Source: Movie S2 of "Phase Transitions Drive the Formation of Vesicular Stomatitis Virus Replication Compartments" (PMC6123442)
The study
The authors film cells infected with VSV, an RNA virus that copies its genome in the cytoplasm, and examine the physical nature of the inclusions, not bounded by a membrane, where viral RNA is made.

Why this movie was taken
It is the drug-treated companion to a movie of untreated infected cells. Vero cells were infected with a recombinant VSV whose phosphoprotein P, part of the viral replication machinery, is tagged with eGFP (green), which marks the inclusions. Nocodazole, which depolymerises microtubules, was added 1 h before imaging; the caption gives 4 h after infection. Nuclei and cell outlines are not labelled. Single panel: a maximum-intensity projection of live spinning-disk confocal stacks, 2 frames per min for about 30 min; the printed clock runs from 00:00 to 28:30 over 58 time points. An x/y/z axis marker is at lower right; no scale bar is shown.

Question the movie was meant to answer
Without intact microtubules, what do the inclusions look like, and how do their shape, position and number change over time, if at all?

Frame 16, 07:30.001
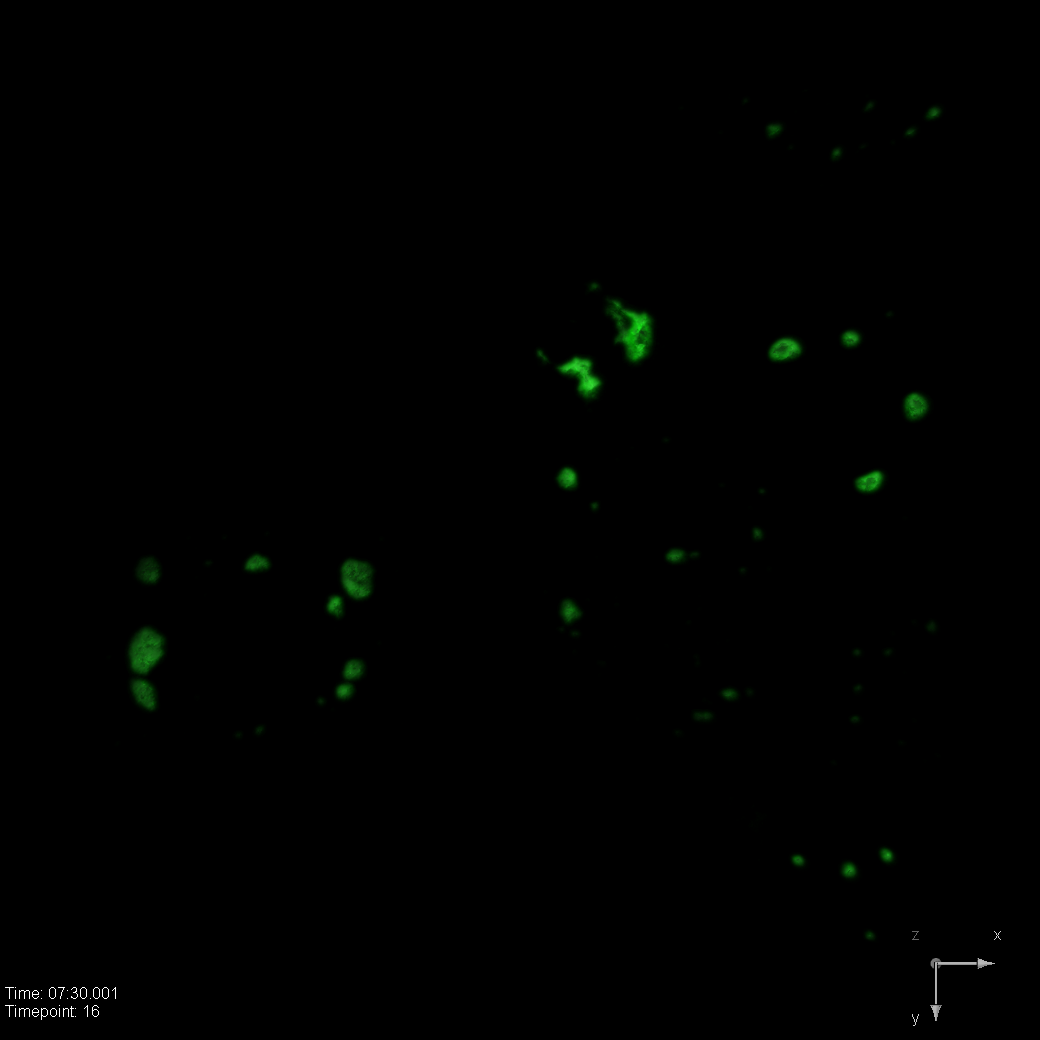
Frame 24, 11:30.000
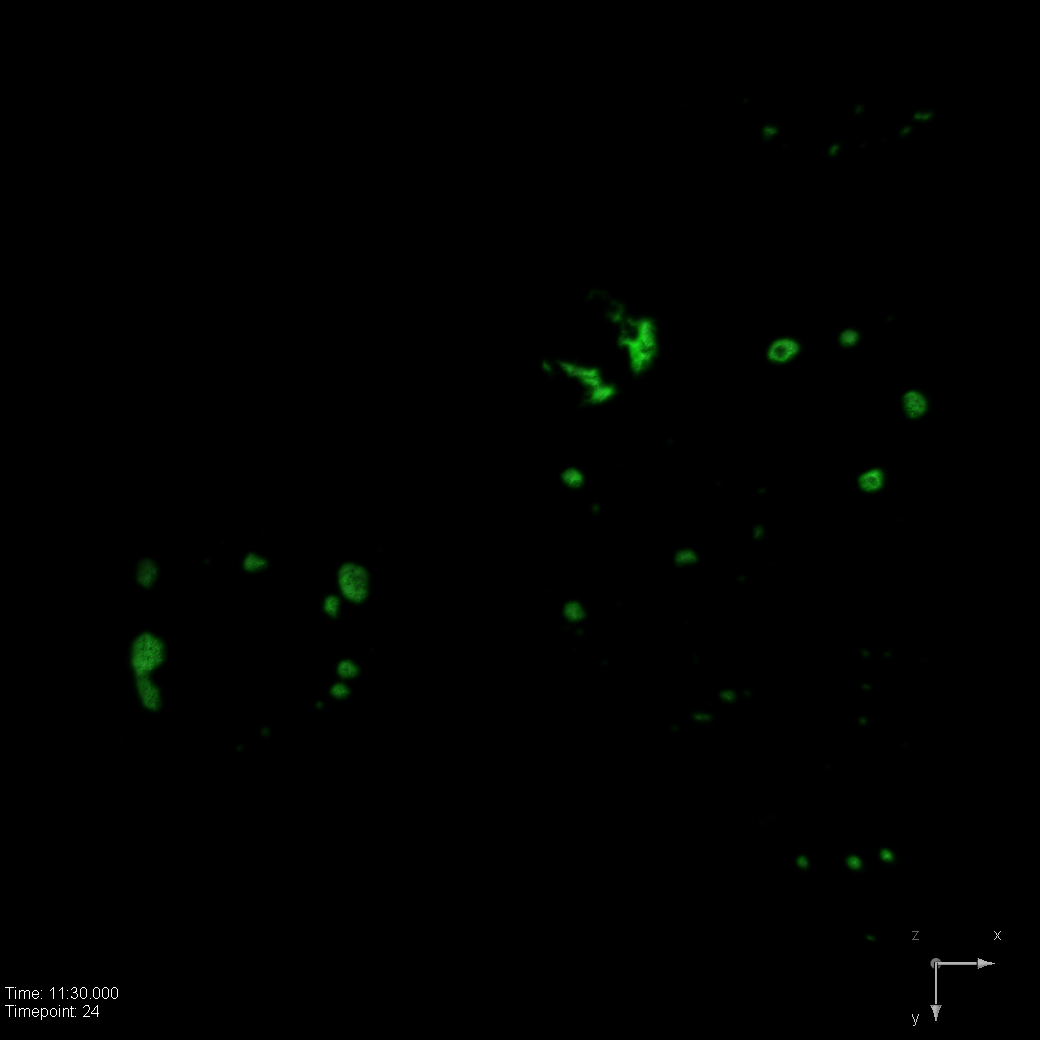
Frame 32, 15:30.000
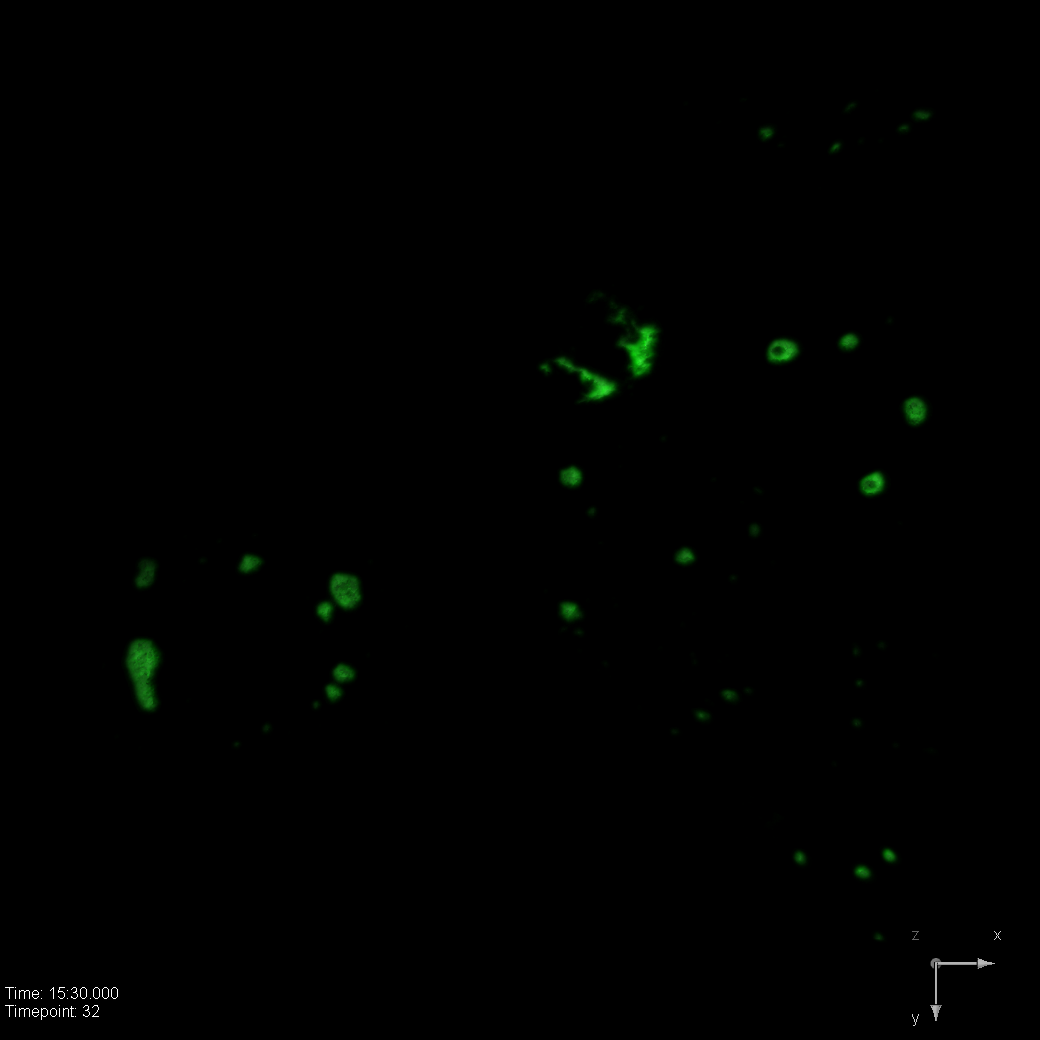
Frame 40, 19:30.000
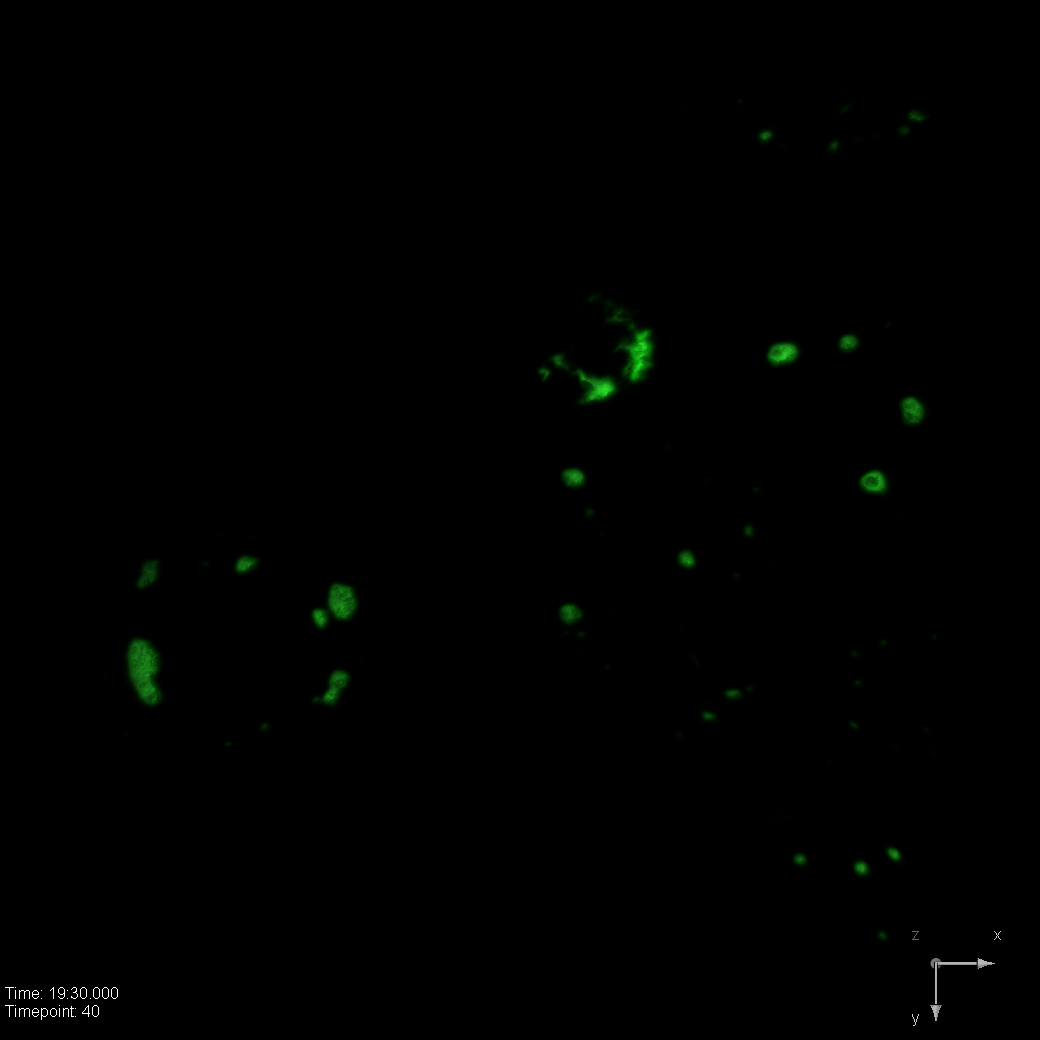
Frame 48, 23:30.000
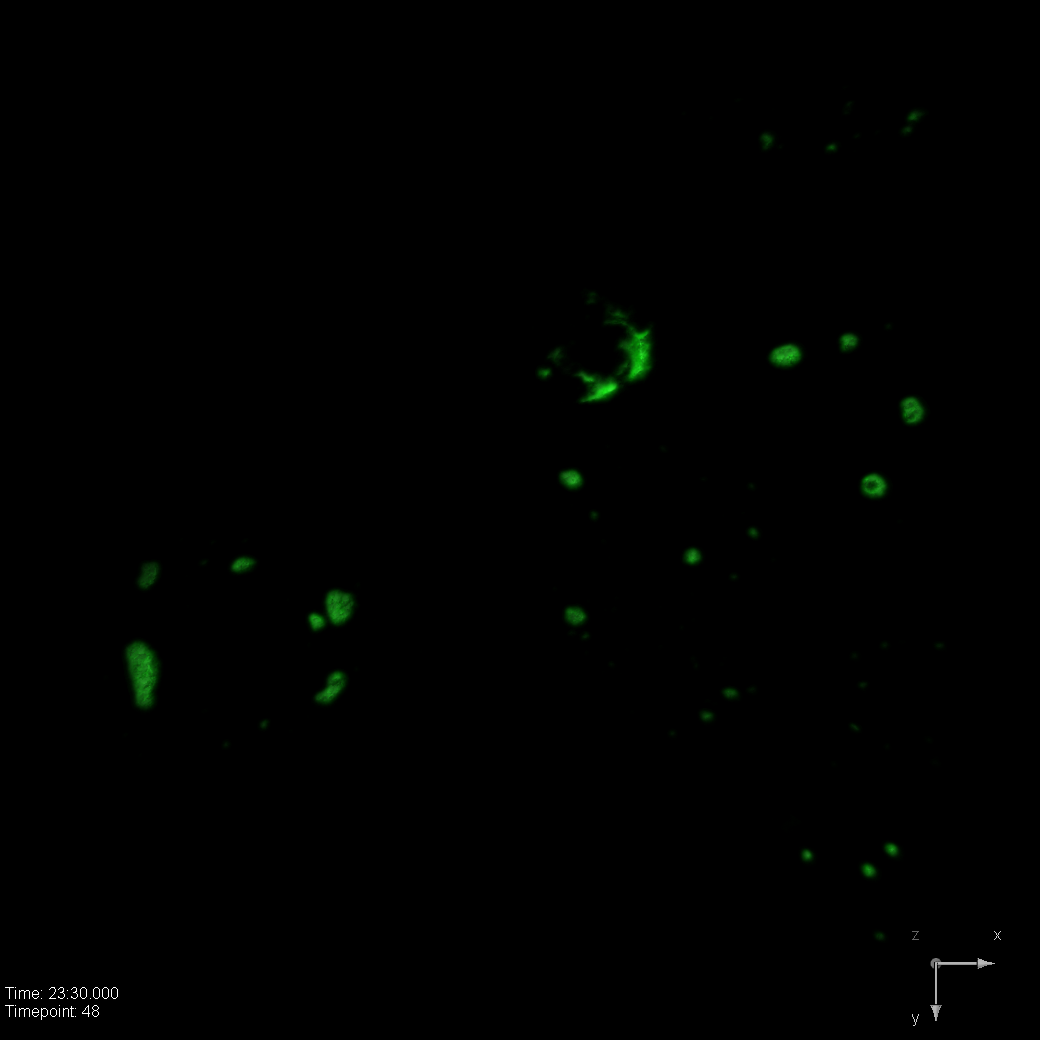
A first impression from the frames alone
Ragged inclusions fail to relax for about 20 minutes in a cell that has almost stopped moving. Frames: after the snap, the two largest inclusions become ragged, with spikes, gaps and faint strands. They are still forked and ragged at the end, although bulk travel has mostly stopped by about frame 32. In the quiet group over the same period, necks fill in about three to four minutes, and a small body mid-field becomes nearly round. Knowledge: a simple viscous liquid rounds up once stress is removed, more slowly when larger. Inference: P-rich material in this cell may have changed state, toward a gel or a network pinned to RNA, membrane or actin, when the cell contracted. Sustained hidden stress is the main alternative. A mechanically or stress-triggered liquid-to-gel change in a viral replication compartment would be notable.

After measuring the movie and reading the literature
Viral droplets stay ragged after cell collapses
In one nocodazole-treated infected cell that suddenly shrank, two large viral droplets were drawn out around a dark, possibly nuclear centre and stayed uneven for over 20 minutes, but the movie cannot tell droplets held in a crowded cell from droplets that stiffened.

What is missing comes first. No FRAP, actin, membrane or nuclear label exists for this cell, so its material state cannot be decided. One test I could run went against my own preferred account: after frame 32 the outer extent of the P signal does not shrink (hull diameter flat at two thresholds, rising at a third), although its radius of gyration falls slowly. Continuing contraction is therefore not shown.

What is seen concerns one cell and its two large inclusions. Between frames 11 and 12 the P signal jumps 29 pixels inward. The inclusions are still compact just afterwards; over three to four minutes they are drawn into forks and strands around a dark centre. Neither regains its starting solidity. From frame 20, 87% of 76 measurements lie below 0.85, against 5% of 154 and 0% of 171 in the two quiet groups. Persistent raggedness is real and, within this movie, confined to the collapsed cell. Bleaching is excluded; loss of 45% of projected signal may account for some gaps.

The jump to a gel is not established. The bodies still change: an arm thins and breaks around frames 36-40, and the upper outline partly recovers at low thresholds, though not at the highest. Raggedness is no marker of hardening: in untreated Movie S1, two of three cells have low-solidity inclusions often (45% and 27% of measurements), the third hardly ever (3%). An irregular inclusion in Fig 3a recovers to nearly 90% within about 90 seconds. The quiet control is also slower than claimed: one neck fills in about three minutes, the larger in about eight and a half, and both merged bodies remain elongated.

Evidence for the reader's idea remains. Fine spikes should relax first and do not. The late bodies remodel less than two bodies of an untreated cell, although quiet nocodazole bodies remodel less still. Untreated cells have microtubules and are an imperfect comparison.

I favour confinement of slow liquid in a collapsed, crowded cell (about 60%) over gelation or pinning (about 15%). That the core is a nucleus rests on an eye-matched scale; the cause of collapse is untested.

The paper's text and Figs 1-4 and S2 do not report or show this cell. Nearest work: rabies inclusions that deform at barriers, and VSV inclusion bodies trapped partly by actin. What is new is a single uncommented example, not a mechanism.

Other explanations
1. Ordinary slow, size-dependent viscous relaxation alone: about 15%. For: both quiet fusions (2 of 2) remain elongated; the larger neck takes about 8.5 min. Against: quiet necks fill, whereas fine spikes that should relax fastest persist.
2. Liquid-to-gel change or pinning to a scaffold set off by collapse (reader's reading): about 15%. For: fine spikes last >20 min; outer extent is static; overlays become steadier; within S2 only this cell is ragged. Against: an arm still breaks; upper body partly recovers at low thresholds; raggedness also occurs in 2 of 3 untreated cells; one irregular inclusion is mobile. No mobility test exists in this cell.
3. Projection or out-of-stack loss as main cause of gaps and strands: about 10%. For: 45% signal loss in this cell only. Against: bright bodies are ragged at several thresholds.
4. Bleaching, clipping, duplicated frames: rejected.

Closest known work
Nearest opened: PMC6123442 (source; read): same virus, marker and drug; inclusions deform under cellular forces, round after release, recover by FRAP. What is left: one uncommented cell where collapse is followed by >20 min of raggedness.
PMC5498545 (Negri bodies, passages opened): liquid rabies inclusions 'reversibly deform when encountering a physical barrier' and lose spherical shape on membrane association; no acute collapse.
PMC10939199 (passages opened): VSV inclusion bodies are trapped partly by actin, latrunculin enlarges the traps; it calls the inclusions irregular in shape. Supports actin confinement or pinning; not shape relaxation after collapse.
PMC10531356 (passages opened): drug hardening of RSV inclusions, shown by FRAP and hypotonic shock; not mechanical.
PMC4474437 (passages opened): VSV M causes cell rounding and cytoskeletal disorganisation.
Abstract openings only: PMC10154025 (influenza condensate hardening), PMC7399486 (GEF-H1/RhoA upon microtubule loss), PMC8887900 (P granules tethered to ER/actin).

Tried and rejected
My first-draft claim that the cell keeps contracting to the end: withdrawn, because hull diameter is flat or rising after f32 although radius of gyration falls; the latter may reflect signal redistribution. Circle fit to the full box failed at f20 and f28, refitted locally. First overlay script crashed. Tracking hopped to the wrong body at f55-58; discarded. At threshold 25 bodies bridge at f48 and f52-55; not used. Automated scale calibration found no usable frame, so scale is by eye. Bleaching, clipping and duplicate frames rejected; blank frame 51 excluded.

